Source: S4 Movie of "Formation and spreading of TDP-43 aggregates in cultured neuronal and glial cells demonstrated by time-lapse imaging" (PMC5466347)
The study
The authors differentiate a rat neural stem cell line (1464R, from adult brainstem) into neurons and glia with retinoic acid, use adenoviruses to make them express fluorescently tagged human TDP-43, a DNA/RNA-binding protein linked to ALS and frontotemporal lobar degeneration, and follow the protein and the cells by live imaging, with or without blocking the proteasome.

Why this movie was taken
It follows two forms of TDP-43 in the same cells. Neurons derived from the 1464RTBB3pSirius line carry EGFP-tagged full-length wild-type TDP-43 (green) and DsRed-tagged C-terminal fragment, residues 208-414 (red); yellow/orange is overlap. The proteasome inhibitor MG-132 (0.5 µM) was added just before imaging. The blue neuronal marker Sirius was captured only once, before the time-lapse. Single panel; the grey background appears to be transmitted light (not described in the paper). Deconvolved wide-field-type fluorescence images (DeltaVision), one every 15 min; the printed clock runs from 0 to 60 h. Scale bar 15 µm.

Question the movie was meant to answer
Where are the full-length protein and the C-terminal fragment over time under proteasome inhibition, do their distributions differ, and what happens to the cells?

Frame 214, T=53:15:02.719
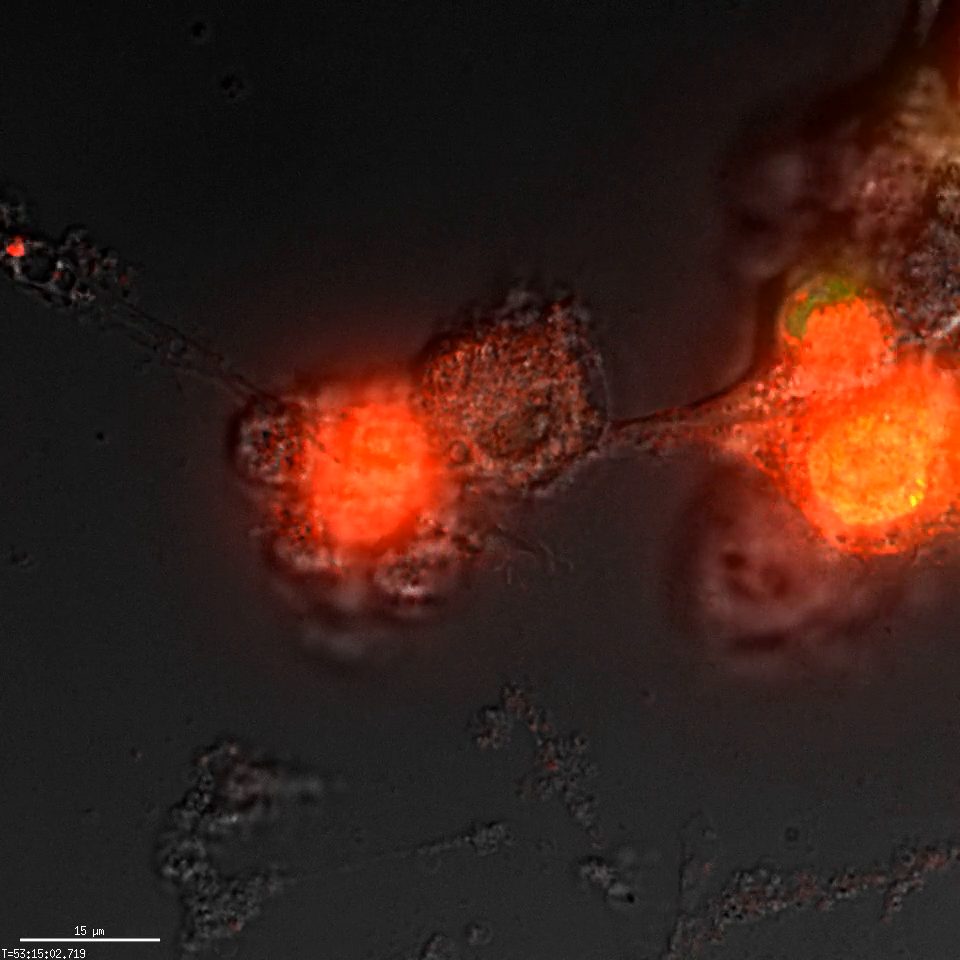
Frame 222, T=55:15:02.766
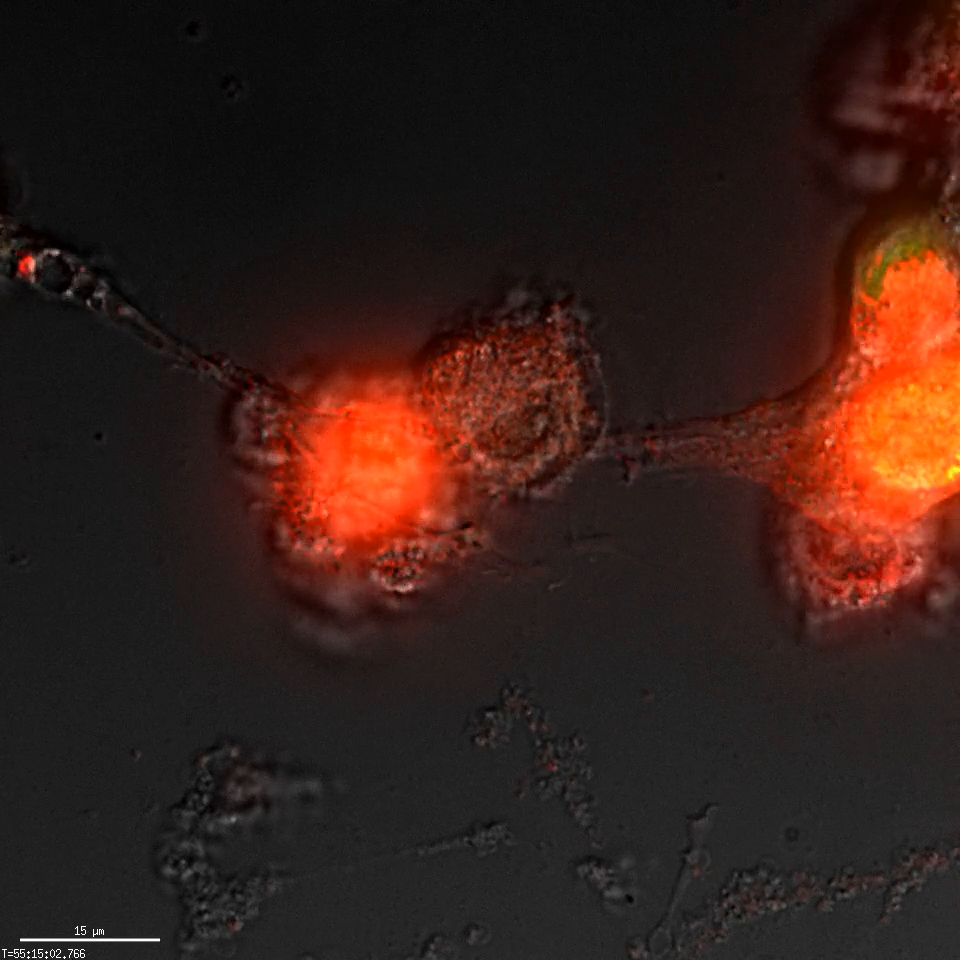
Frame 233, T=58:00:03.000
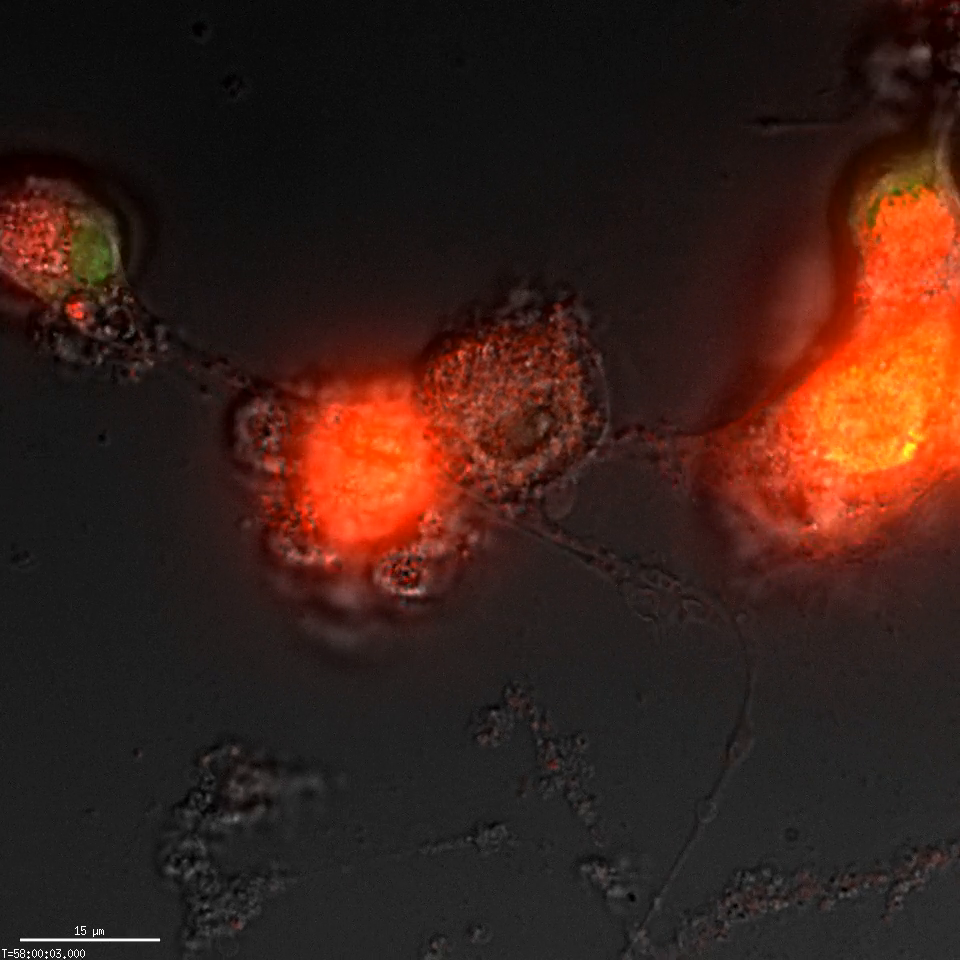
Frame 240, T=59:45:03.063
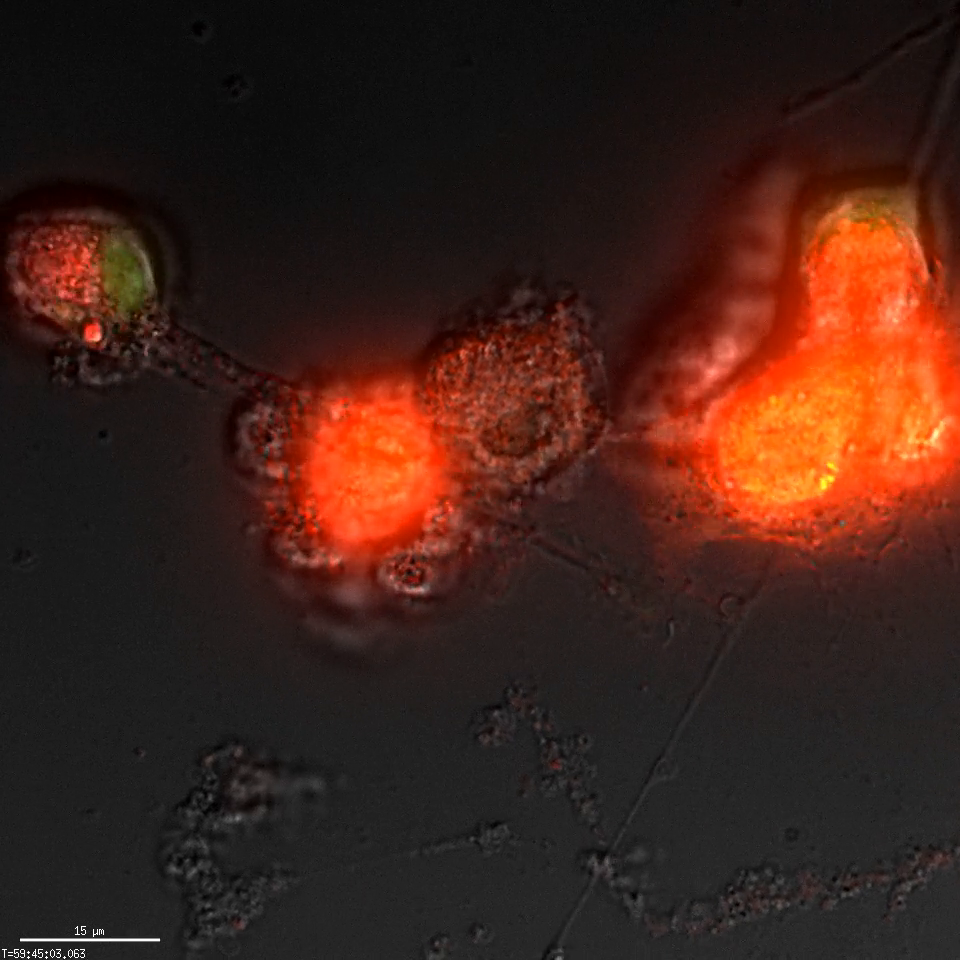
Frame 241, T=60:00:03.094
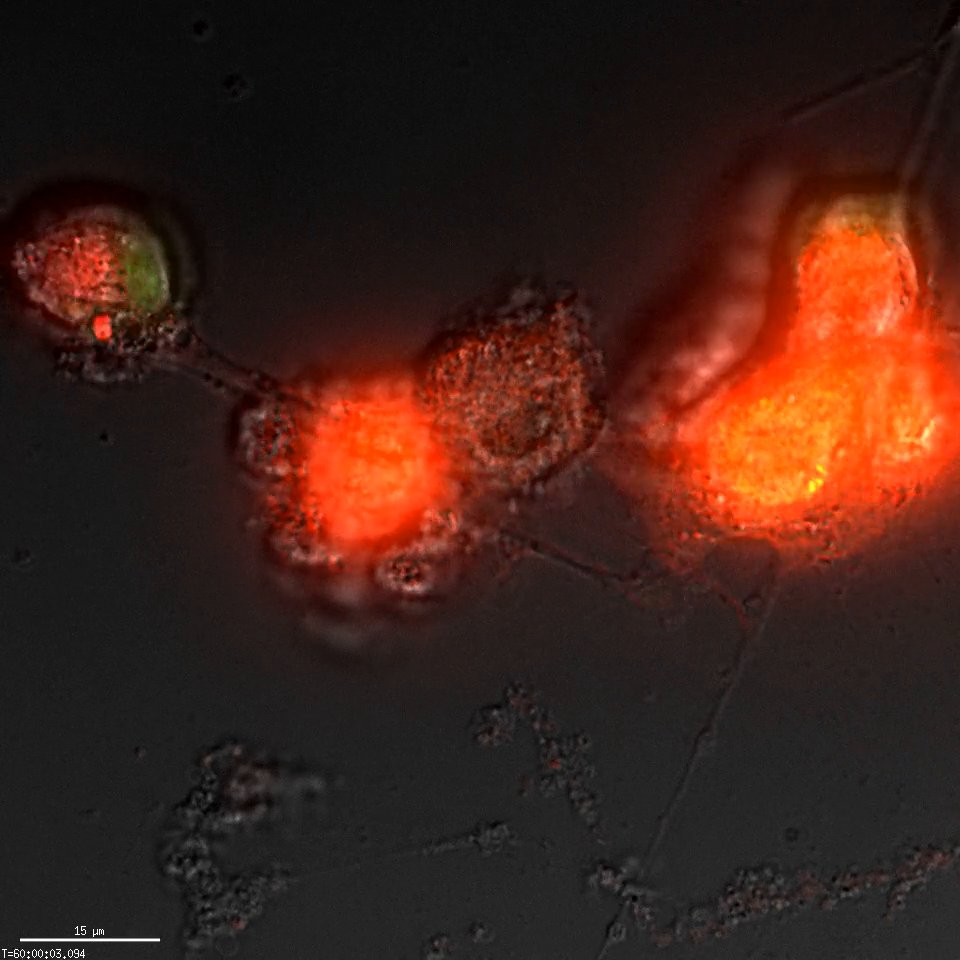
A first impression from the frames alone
EGFP-rich spots hold their place at the edge of a nucleus-sized zone for hours. Seen: a short row of spots, stronger in EGFP than their surroundings, stays on the same side of the oval while the cell advances, is pulled back and advances again. Persistence relative to the oval makes noise unlikely. Inference: these may be discrete full-length TDP-43 accumulations at the nuclear periphery or just outside it, unlike the diffuse overlap in the central neuron. They would be the only candidate focal full-length bodies here.

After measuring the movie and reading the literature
Bright green specks fixed on a TDP-43 clump
In one neuron with its protein-disposal system blocked, one to three specks about one micrometre wide, bright in the green (full-length TDP-43) channel, keep their place for eight hours at the edge of an oval body that may be a mixed protein clump rather than a nucleus.

The tests that would settle this finding cannot be run on the movie: there is no nuclear marker over time, red is clipped, and raw data and FRAP are missing. What follows concerns one cell in one movie.

Late in the recording a cluster of neurons carrying EGFP-tagged full-length TDP-43 and DsRed-tagged C-terminal fragment enters the field under proteasome inhibition. The brightest cell has a nucleus-sized orange-yellow oval with a short row of yellow spots on its lower right edge. The spots are real: detected in 33 of 33 frames over eight hours, as one to three components, with green ~230 against ~138 in the oval, unclipped, and about 4 um from the oval centre while the cell advances and retreats. They are not seen in transmitted light. Similar spots appear at the border of the same cluster at 28-31.5 h, in a cell that cannot be matched.

Their composition is open. Because red is clipped, the spots are green-bright, but not shown to be richer in full-length protein than in fragment. A slope near 0.1 or less argues against pure bleed-through, but a knot dense in both proteins would look the same.

Their location is also open. The oval's own texture is carried along with the spots: 5 of 5 comparisons exceed the mirror null, from 0.91 at 15 min to 0.66 at 6 h against about 0.48. This suggests a stiff body. The controls are weak, however. Living nuclei barely exceeded null in 5 of 10 comparisons, limited by low contrast, and the known collapsed aggregate failed against one null in 1 of 5. By eye, full-length speckles in a living S6 nucleus rearrange around dark nucleoli, which the oval lacks. Published Fig 5b shows a round, orange, nucleus-sized aggregate beside a separate green nucleus. I therefore favour, at about 50%, dense parts of the rim of a mixed cytoplasmic aggregate. Bodies at the rim of a nucleus (25%), a squeezed nuclear remnant and autofluorescent granules remain.

The source paper reports mixed aggregates but not, in what I read and viewed, these spots. Gel-like C-terminal inclusions (PMC9171420), MG132-induced nuclear puncta (PMC11257039) and sequestration of normal TDP-43 into inclusions (PMC10023653) cover the kind. New is only the eight-hour persistence of rim spots in one cell; the tag-swap movie S6 shows no lasting equivalent in sampled frames. Unclipped raw two-colour data with a nuclear marker would decide it.

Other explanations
(a) Oval is the nucleus and the spots are full-length TDP-43 bodies at its rim (~25%). For: size, green level, known MG132-induced nuclear puncta. Against: persistent texture, clipped red throughout, no nucleolus; none decisive. (b) On composition, separate from location: the spots are bright in both colours, with red hidden by clipping (~50%). Pure bleed-through is less likely: green/red slope in unclipped DsRed-dominated pixels is 0.06-0.12, so red would have to exceed the clip many times. But the collapsed central body, which looks red, still has green minus blue of 57-61 under clipped red, so bleed or residual EGFP is not negligible. (c) Squeezed nuclear remnant, as in the neighbour's green crescent (~10%). Against: small, discrete, brighter than the crescent. (d) Autofluorescent granules (~10%): the Methods exclude red autofluorescence that also shows in green, so it occurs; no test here. (e) Noise, compression or display clipping of green (<5%): 33/33 frames, green unclipped; deconvolution may sharpen the spots.

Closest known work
Nearest: PMC5466347 (source, opened): same mixed WT/CTF aggregates and a round aggregate beside the nucleus; left as new is only the persistence of rim spots in one cell. PMC9171420 (opened): TDP-25 inclusions in rat neurons are gel-like and less mobile than nuclear full-length TDP-43 by FRAP; no full-length rim spots in the passages read. PMC11257039 (opened): MG132 gives coarse nuclear TDP-43 puncta in HeLa cells; nuclear, no CTF. PMC10023653 (opened): inclusions of aggregation-prone TDP-43 sequester and immobilise normal TDP-43; nuclear puncta of 0.5-2.5 um; different cells and stress. PMC3146516 (opened by keyword, no match; abstract only): MG-132 causes cytoplasmic TDP-43 aggregation in neurons. PMC3013128 (not opened, abstract only): C-terminal fragments aggregate readily.

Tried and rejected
Transmitted-light granules: rejected. Green clipping: rejected. Green-to-red ratio at the spots: impossible, red clipped. First registration script failed, rerun with mirror nulls. Red level of the neighbour's crescent as evidence against haze: dropped, because its mask selected pixels with low red relative to green. S6 search: red hits in 8 of 34 sampled frames, mostly in the nucleus; one brief pair of specks over the aggregate at frame 86. Olive patches at frames 108-126 are low-red areas without extra green.

